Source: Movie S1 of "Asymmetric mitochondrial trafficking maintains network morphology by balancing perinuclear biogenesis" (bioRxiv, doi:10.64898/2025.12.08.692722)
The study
The authors grow COS-7 cells (fibroblast-like, immobile, without obvious polarised function) on arch-shaped, fibronectin-coated micropatterns so that cells share a similar crescent shape with two tips. They label part of the mitochondria by light and follow where the labelled material goes.

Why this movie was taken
It compares two labelling sites in otherwise untreated cells. Cells express mEos3.2, a green-to-red photoconvertible protein targeted to the mitochondrial matrix. Green is native protein; magenta is photoconverted protein. Left panel: a cell photoconverted in the perinuclear region. Right panel: another cell photoconverted peripherally, at a cell tip. Dashed circles mark the photoconverted regions (about 7 µm diameter); the grey cell outline comes from phase contrast. Widefield fluorescence, one image every 3 min for about 90 min, played at 3 frames/s. Photoconversion was done up to about 3 min before the first image. Scale bars 10 µm.

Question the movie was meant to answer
Where does the photoconverted mitochondrial material go over time, and how does this compare between the two labelling sites?

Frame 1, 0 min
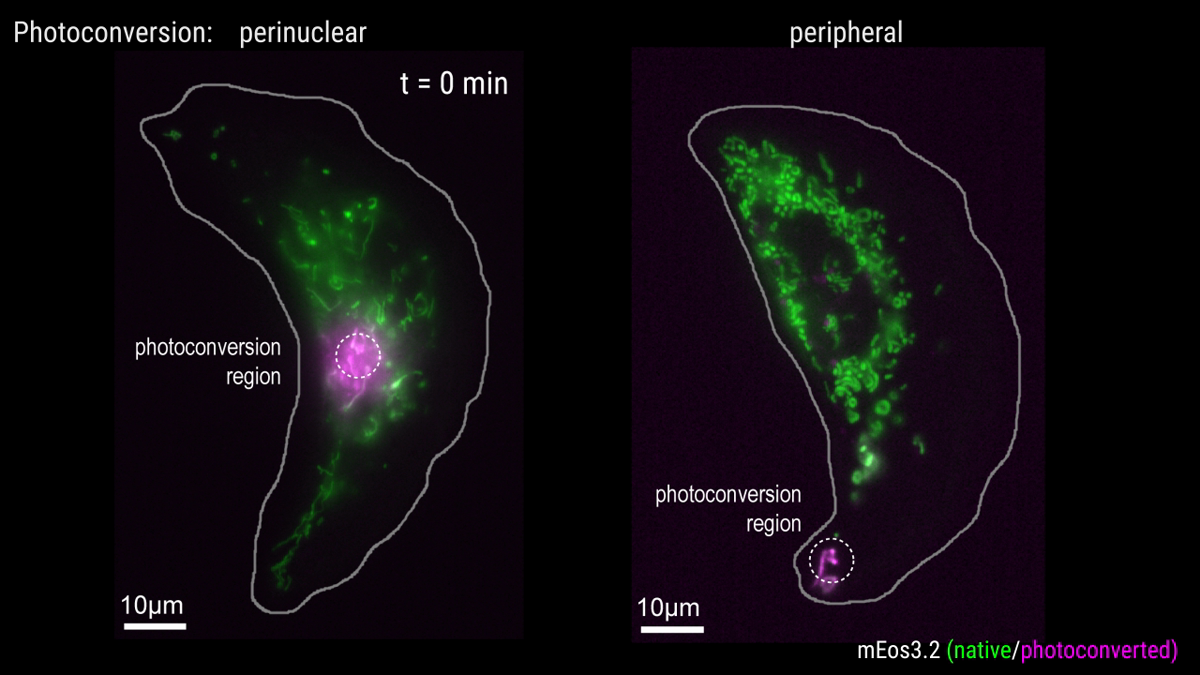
These COS-7 cells, held in a crescent by the fibronectin pattern, distribute mitochondria between a crowded perinuclear zone and two sparse tips. In animal cells generally, kinesin-1 carries mitochondria outward along microtubules and dynein carries them inward, while fusion lets neighbours mix matrix contents and fission separates them. Because mEos3.2 sits in the matrix and its conversion is irreversible, converted protein marks where material started. It can then spread by organelle movement or by sharing through fusion, and the experiment asks whether centre-to-tip and tip-to-centre traffic are equivalent.

At the start, the perinuclear-labelled cell holds its converted protein in a dense central cluster. Some signal lies outside the circle along tubules, perhaps because matrix is continuous there or conversion light spread, although widefield blur from this thick region exaggerates the halo. A strand of unconverted mitochondria already reaches one tip; only a few scattered ones lie near the other.

In the tip-labelled cell, a small group of almost fully converted mitochondria sits apart from the main population, with a nearly empty stretch between. Its other mitochondria are mostly short rods and rings around the presumed nucleus, more fragmented than in the first cell, so the two cells may differ in matrix connectivity too.

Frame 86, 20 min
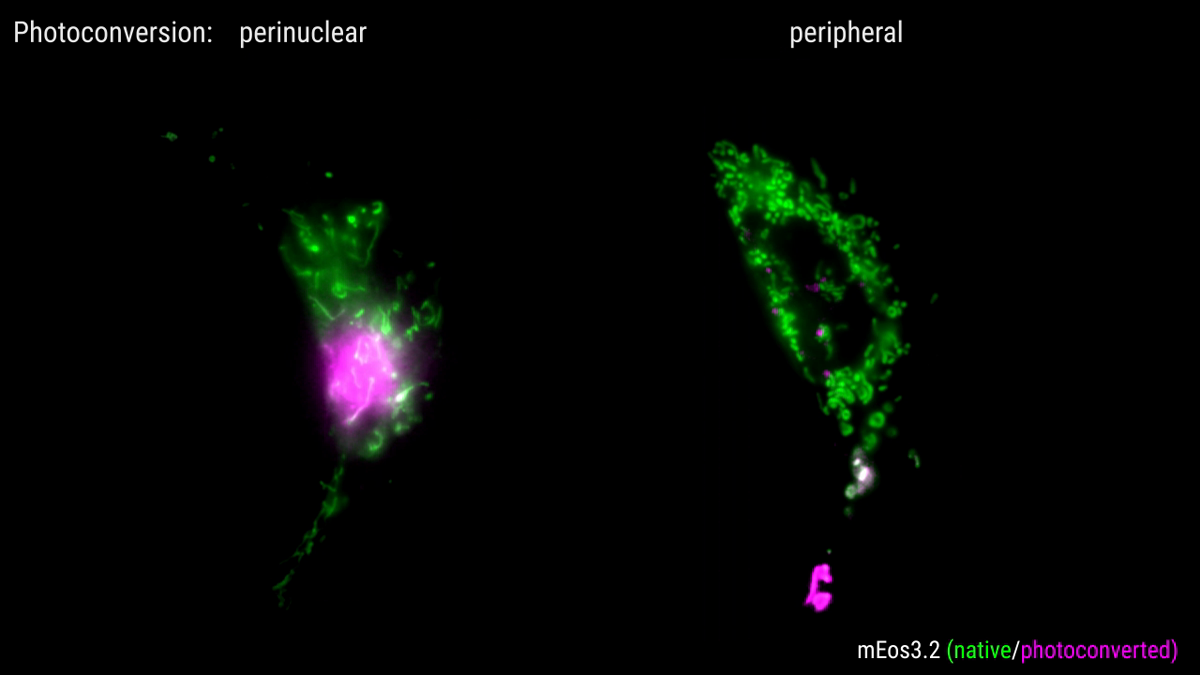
The system has not moved on from the first time point: the clock reads about 0:20 and the mitochondria lie exactly where they were, shown slightly enlarged and with the converted protein displayed more strongly. The larger halo in the perinuclear-labelled cell and the apparently more distal tip group are therefore not movement, and nothing can yet be said about how motile or tethered the mitochondria are.

The stronger display does make the starting condition clearer. In the perinuclear-labelled cell, the strand to one tip and the scattered mitochondria near the other carry no visible converted protein, so anything converted seen there later must have come from the centre. In the tip-labelled cell, roughly 10 µm of nearly empty cytoplasm separates the converted group from the main population, and this is the distance tip-derived mitochondria must cover. A mixed group at the near edge of the main population already carries both protein forms. Conversion took place up to about 3 min earlier, so stray light is the simplest explanation, but very early fusion or an unseen connection cannot be excluded. The faint converted specks around the nucleus were also there from the outset and are not evidence of transport.

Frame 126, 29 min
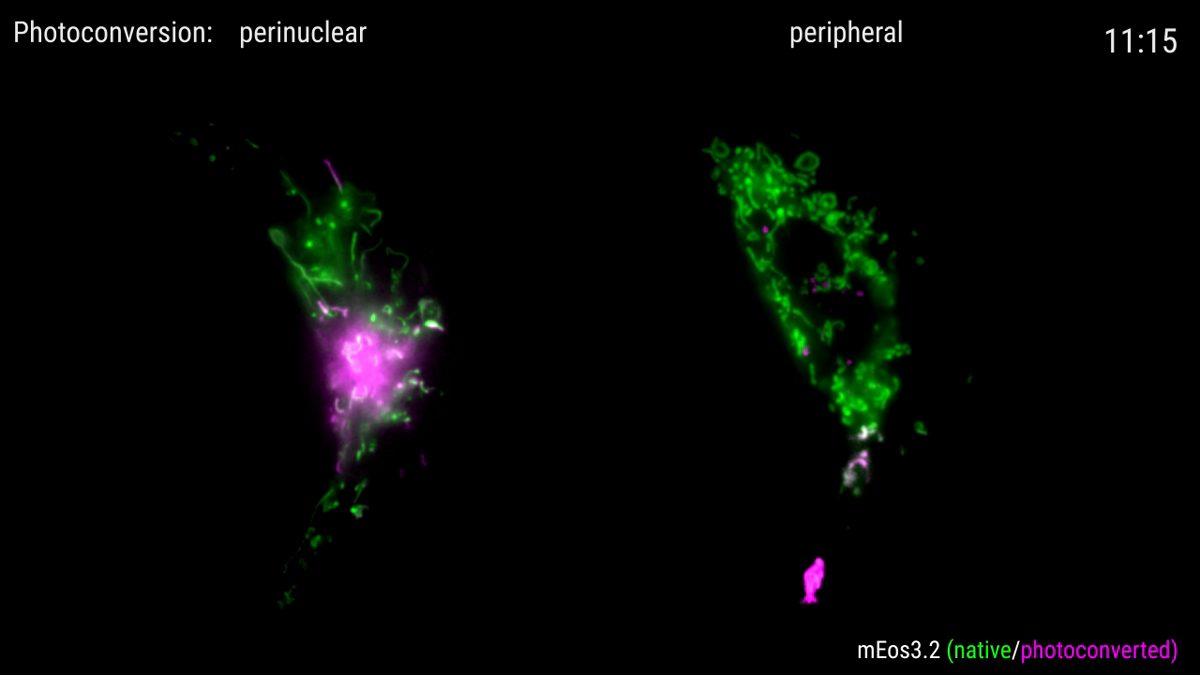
Converted mitochondria are now leaving the centre of the perinuclear-labelled cell, the first within about 3 min by the movie's clock. Small, almost purely converted mitochondria appear along the strand at about 3 min, and by about 6 min one lies close to its tip, roughly 20 µm beyond the labelled cluster. A converted rod now lies beyond the unconverted mitochondria on the opposite side. Their near-pure label and the unconverted mitochondria left around them suggest that whole organelles travelled, probably along microtubules by kinesin-1, rather than matrix passing by serial fusion. Some tubules around the cluster carry both forms, so local sharing is also possible. The tip signal did not persist, so it may have reversed or left focus.

The tip-labelled group contracts from an open loop into a compact clump and changes shape without visibly sending pieces inward. The mixed group near the main population moves slightly closer to it, so some inward drift is possible.

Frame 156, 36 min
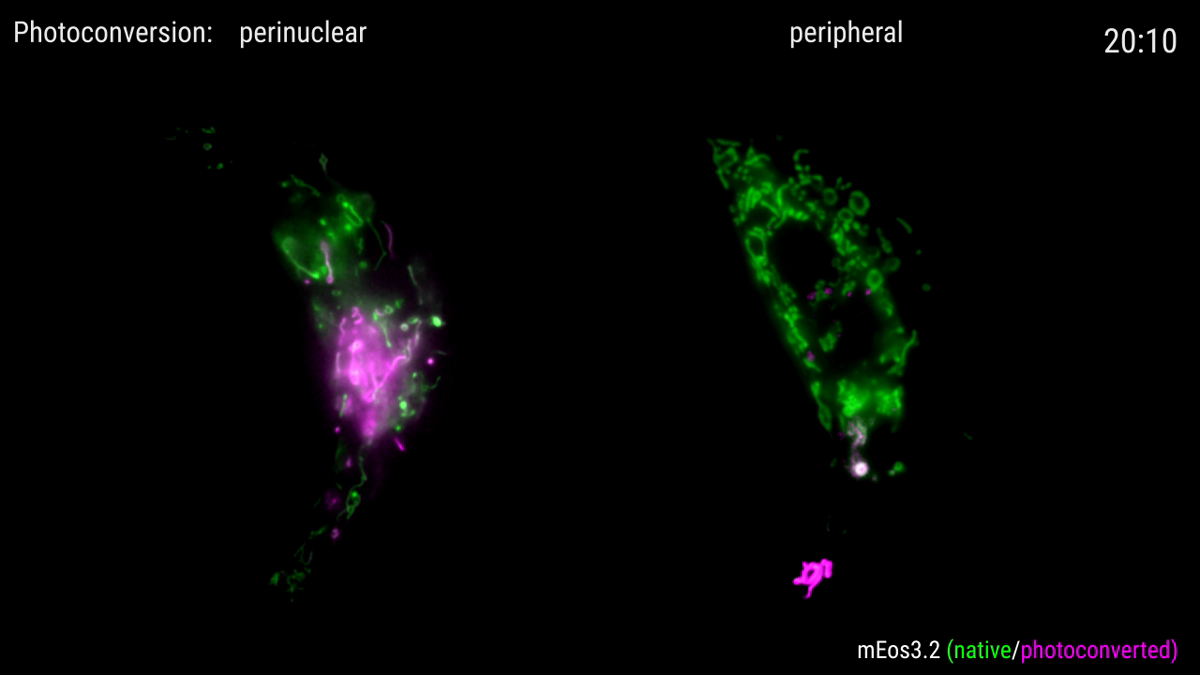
Mitochondria from the centre of the perinuclear-labelled cell are now spreading toward both tips, in separate steps. A converted clump gathers at the base of the tip-bound strand by about 14 min on the clock, and by 20 min several small converted pieces lie along that strand, the farthest about halfway down it. On the opposite side, a converted rod has moved among unconverted mitochondria, and a new converted tubule lies along the convex edge. Their still-distinct label favours whole-organelle transport, probably by kinesin-1, though 3 min sampling cannot link every piece. The rod that led toward the other tip meets a different fate: by about 17 min a thin branched tubule carrying both protein forms lies in its place, and by 20 min that tubule is mostly native. The rod probably fused with unconverted mitochondria and its label was diluted, although it could have reversed or left focus.

The tip-labelled group opens from a clump into a looped tangle, so its members are mobile, yet none visibly crosses the gap inward. The mixed group stays beside the main population, its outer end rounding into a bright sphere. That weakens my suggestion of inward drift, since reshaping alone could explain the shift.

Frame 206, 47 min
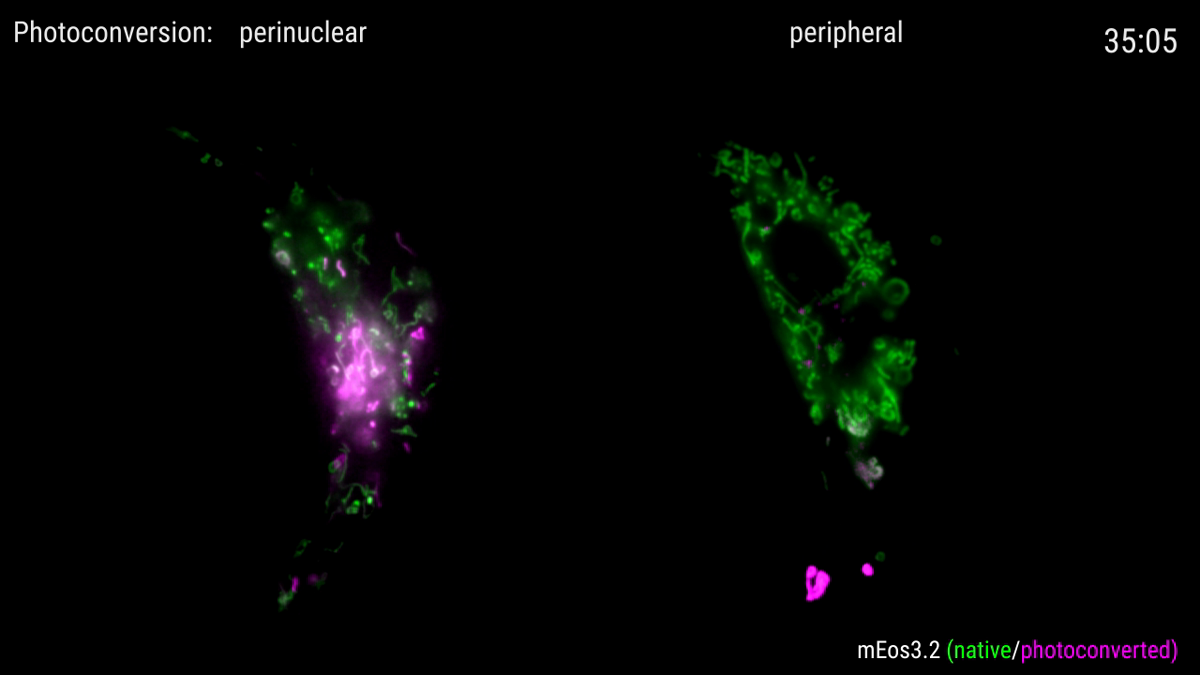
Converted mitochondria from the centre of the perinuclear-labelled cell have now reached the tip of the strand and stayed there. Thin converted tubules run along the strand at about 25-28 min on the clock, and converted pieces then sit near its end in every image from 30 to 35 min. This persistence makes delivery more convincing than the earlier brief visit, and their distinct label still favours whole-organelle transport, probably by kinesin-1. Toward the opposite tip, a converted rod gives way to two short rods, consistent with fission, while a nearby ring carries both protein forms, probably through fusion. The far tip itself remains unconverted.

The tip-labelled group sheds a small piece that rounds up beside it. By about 33 min a tubule reaches inward from the group, but it is gone by 35 min, so pulling or growth in that direction was not sustained. The mixed group's bright sphere gives way to dimmer curled forms, with no clear entry into the main population. Export therefore still appears mainly outward.

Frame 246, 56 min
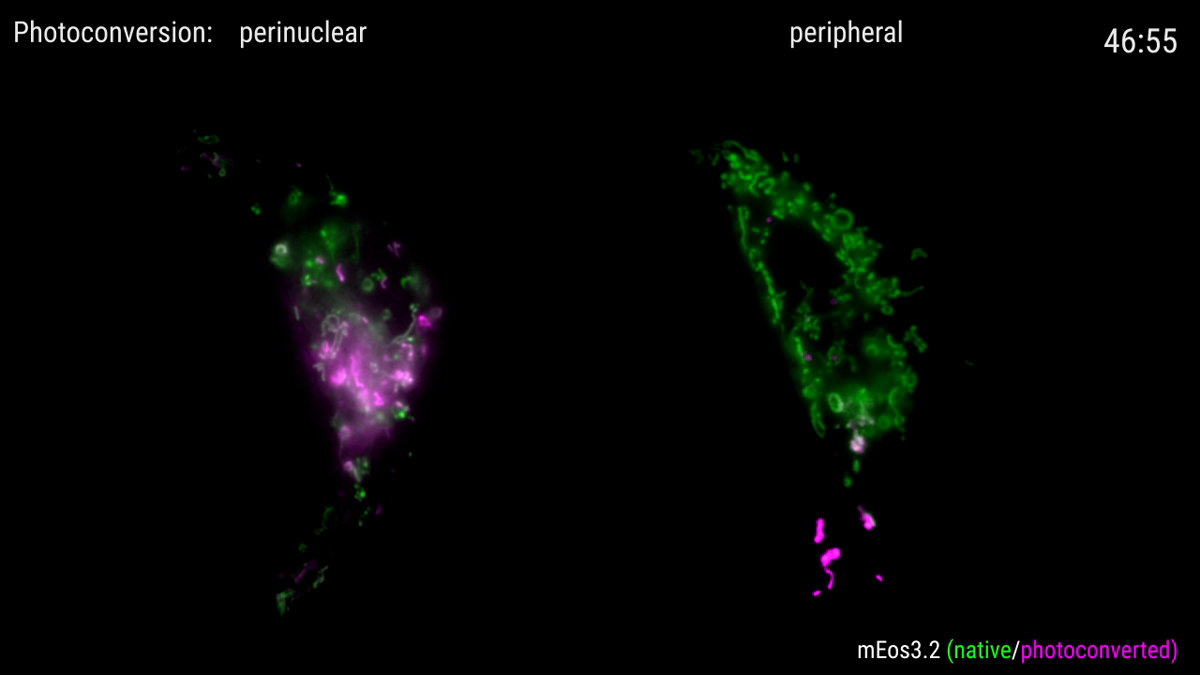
Tip-derived mitochondria are now moving inward. In the tip-labelled cell, the shed piece advances several micrometres into the gap by about 41 min on the clock, then stretches and folds there without crossing. By 47 min the remaining clump has separated into rods and dots, one on the inward side, consistent with fission or with already separate members untangling, and the converted group as a whole has shifted about 5 µm inward. Dynein could be pulling them, but motors are not visible. Traffic also runs the other way: a small mitochondrion carrying both forms appears just beyond the mixed group at about 38-41 min, and by 44 min a similar one lies in the gap beside the advancing piece. Native protein then overlaps part of that piece, so contact or fusion is possible. The rest of the mixed group has moved against the main population, reviving the inward drift I had discounted and weakening my "mainly outward" conclusion.

In the perinuclear-labelled cell, converted mitochondria now reach the previously unlabelled far tip region and are seen there from about 41 min onward. Others remain near the end of the strand. More tubules around the centre carry both forms, probably through fusion, so local mixing accompanies transport to both tips.

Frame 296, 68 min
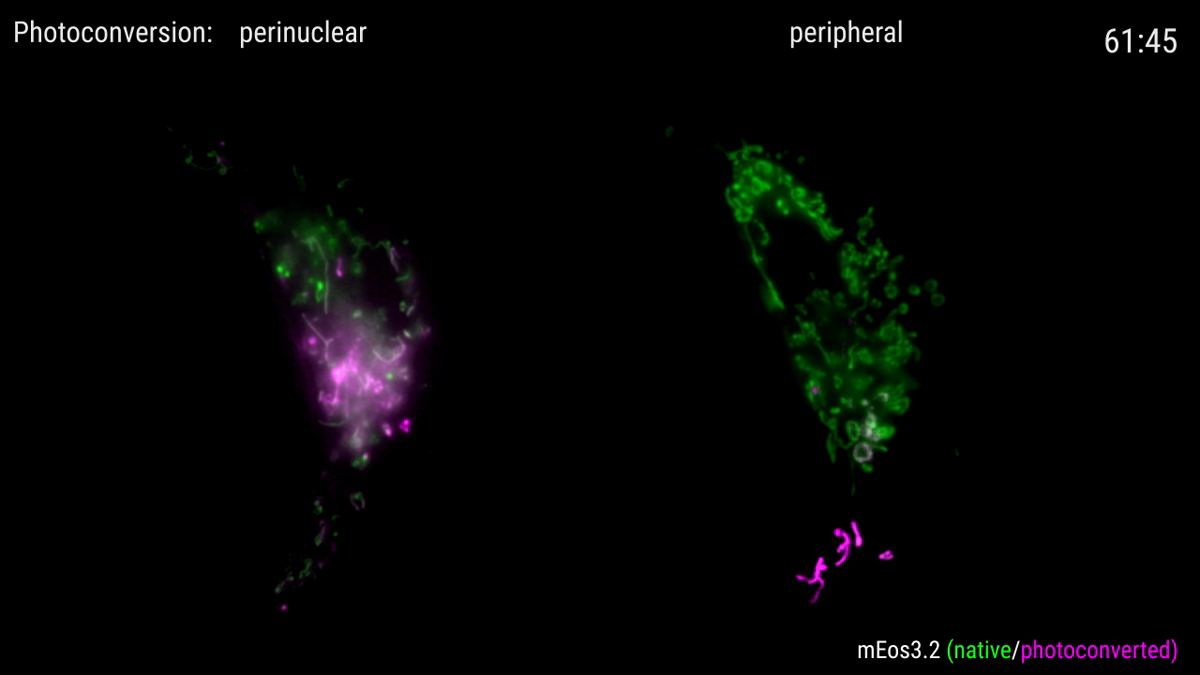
Mitochondria from the tip-labelled cell are probing the gap, but most do not leave. At about 52 min on the clock one rod stretches back toward the tip while others stay on the inward side. By 54 min two small dots lie farther in. The paler one, carrying both protein forms, is next to the main population and no longer separate at 57 min, so it may have joined the mixed group, though it could equally have budded from it, as a similar dot did earlier. The almost purely converted one is gone from there by 57 min, when a similar dot lies about 5 µm farther back, level with the inner end of the tip group. By 62 min the remaining converted mitochondria have drawn together into branched rods whose inner end lies about 6-7 µm inward of where the group began, with the rest of the gap nearly empty. Back-and-forth movement with this small net advance fits alternating kinesin and dynein pulling. These rods look almost purely converted, so the native overlap I noted gives little support for lasting fusion.

In the perinuclear-labelled cell, converted and mixed pieces now line the strand, with a converted dot at its very end, and some converted signal persists at the other tip. Long mixed tubules extend from the centre, so transport and probable fusion continue together.

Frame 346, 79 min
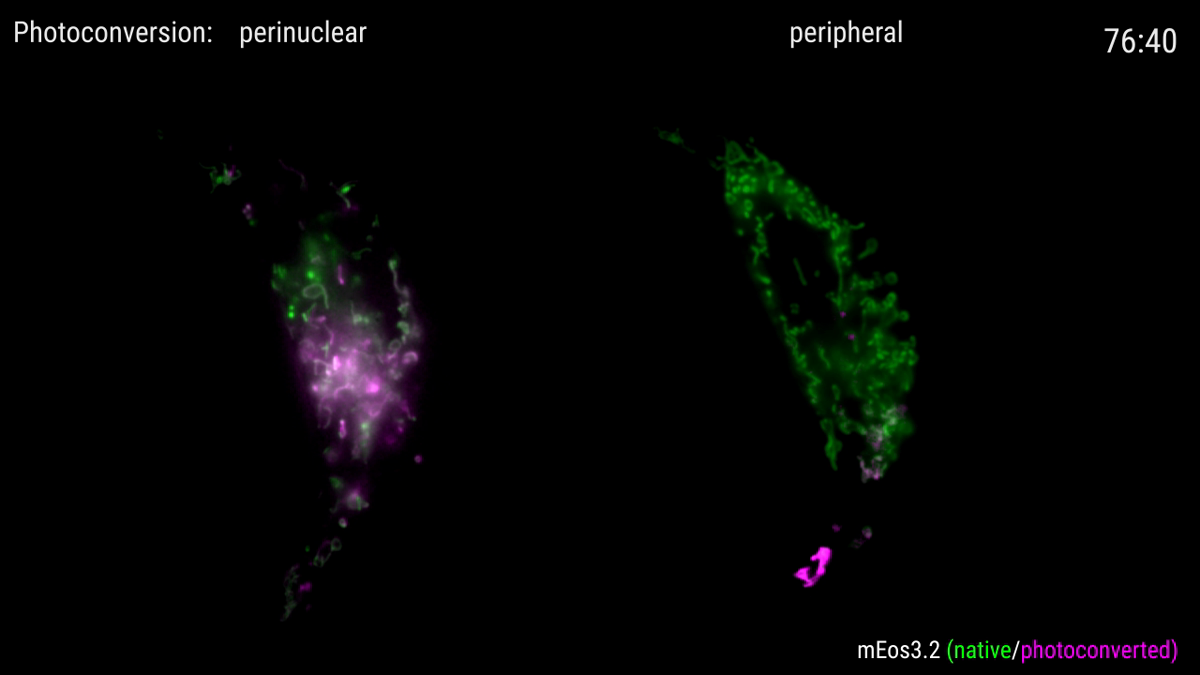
Mitochondria from the centre of the perinuclear-labelled cell keep spreading while increasingly sharing their matrix. From about 69 min on the clock, converted and mixed pieces appear along the margin toward the far tip, where a small cluster now contains both protein forms. The separate pieces along the convex edge give way to longer, mostly mixed tubules, probably through fusion, though closely overlapping organelles could look similar. Mixed pieces also dominate the strand, so whole-organelle transport and matrix sharing together now carry label to both tips.

The tip-labelled cell now sends material outward too. Its mixed group stretches into the gap at about 67 min and shortens by 69 min, leaving two small mixed mitochondria near the tip group that remain there at 77 min. They most likely came from that extension, although a tip mitochondrion that had fused is possible. The mixed group's earlier approach to the main population was therefore weaker evidence of inward drift than I suggested. The bright tip mitochondria move back toward the tip by 69 min, separate, then regroup by 77 min, still almost purely converted: they move, but mostly stay local and exchange little matrix.

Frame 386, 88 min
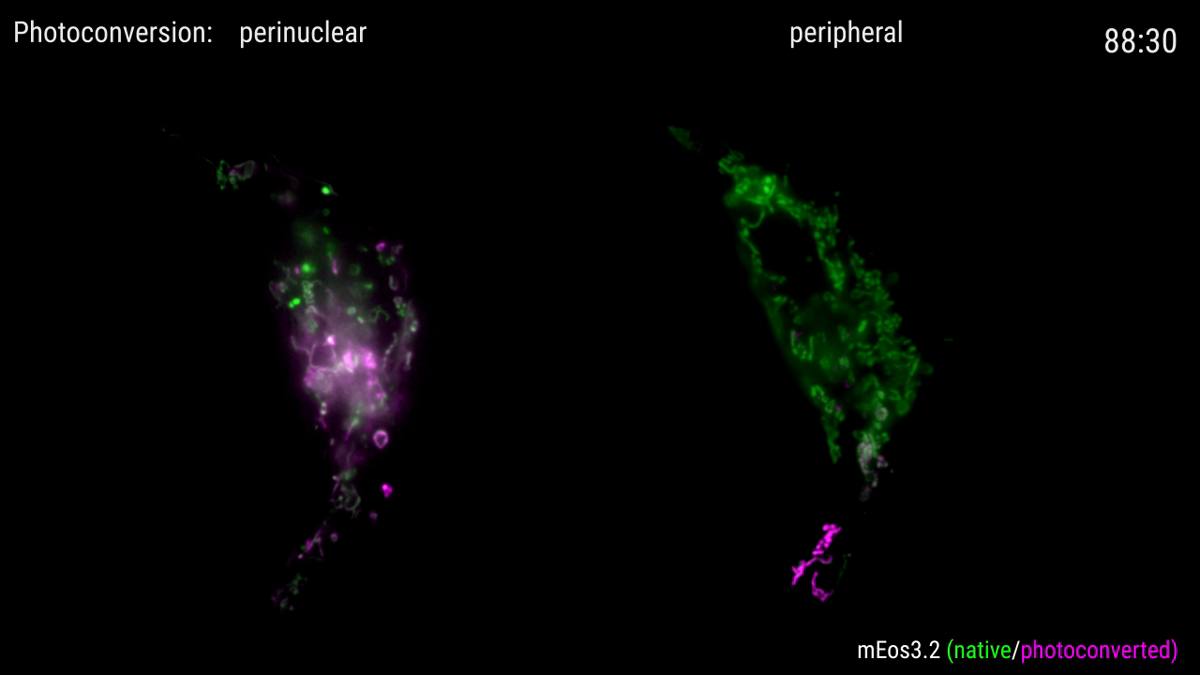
Centre-derived mitochondria remain spread to both tips, while most tip-derived ones have still not left after 88 min on the clock. In the perinuclear-labelled cell, converted mitochondria keep leaving the cluster: a compact converted clump near the strand's base persists from about 82 min, and a converted ring separates from the cluster's edge by 88 min. Converted and mixed tubules reach the far-tip cluster along the margin, so label there is still accumulating. Some of the long mixed tubules along the convex edge become short pieces and rings, consistent with fission, while others stay elongated.

In the tip-labelled cell, the group stretches by about 82 min, breaks into rods and dots, then spreads as branched rods, still almost purely converted. Outward supply continues: one of the small mixed mitochondria comes to lie against the tip group, and at about 86 min a thin native tubule extends from the main population across the gap. At 88 min a separate native thread lies beside the group, perhaps its detached end, without evident mixing. No converted signal has built up deeper in the main population, so inward transfer, if any, is below what can be seen here. With one cell per site, differing in fragmentation, this supports unequal exchange but cannot establish its cause.

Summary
COS-7 cells distribute mitochondria by moving whole organelles, known from other work to use kinesin-1 and dynein on microtubules (PMC10011603), and by sharing matrix through fusion. Both seem to act here, though motors and microtubules are not visible.

In the perinuclear-labelled cell, the first converted mitochondria left the central cluster within about 3 min, and one was near the end of the strand by about 6 min. Almost purely converted pieces persisted there at 30-35 min and appeared in the opposite tip region from about 41 min. One exported rod gave way to a mixed tubule at 17-20 min, an early probable fusion. Mitochondria carrying both forms became more common, especially after 70 min, although native fluorescence faded by about 40%, which alone would make them look purer. Transport probably came first, with fusion then diluting the label. Some long mixed tubules later gave way to short pieces and rings, consistent with fission.

In the tip-labelled cell, converted mitochondria clumped, separated and regrouped. The group advanced about 5 µm inward by 47 min and then moved back and forth. One small dot may have joined the mixed group at 54-57 min, but most remained near the tip, almost purely converted, at 88 min. From about 67 min, mixed and native mitochondria moved outward to the tip group.

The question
Centre-derived material spread toward both tips, whereas tip-derived material mostly stayed local, with limited inward excursions. The frames at 6, 35, 62 and 88 min on the clock show this contrast against the 0 min start, and late outward movement in the tip-labelled cell points the same way. Other work found a similar asymmetry in hippocampal axons, where mitochondria from axon ends never reached the cell body (PMC4865487).

The movie answers the comparison only partly. Each site is represented by one cell, and the tip-labelled cell began more fragmented. Even from the centre, only about 1% of the displayed converted signal lay at each tip by the end. The central circle labelled far more mitochondria, so an equal fraction escaping from the tip would be a single small dot, easily lost by fusion into the main population. No converted signal accumulated there, but stray conversion near its edge obscures arrivals. The movie supports outward-biased exchange but does not establish its cause.

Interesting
1. In the tip-labelled cell, outward and inward traffic can be compared within one cytoplasm. Mixed and native mitochondria crossed the gap to the tip group at 67-88 min, while no tip mitochondrion clearly entered the main population. That argues against a cell in which nothing moves, though fragmentation could still limit matrix exchange. Moderately sure. Test: convert both sites successively in matched cells and measure the fraction leaving each.

2. Tip mitochondria moved, split and regrouped, yet stayed almost purely converted even with native threads nearby at 86-88 min. Isolation may limit fusion, or conversion light may have damaged them. The purity is clear; the cause is a guess. Test: measure membrane potential, vary the light dose, and assay fusion with mitofusin or OPA1 knockdown.

3. Rings recurred in both cells and were already present away from the circle in the tip-labelled cell at 0 min. They could reflect stress, self-fusion or normal remodelling; elsewhere, depolarised mitochondria shorten into indented spheroids that can be taken for rings (PMC5762872). Sure of the ring-like shapes, unsure of the meaning. Test: compare unconverted and unilluminated cells using superresolution and antioxidants.

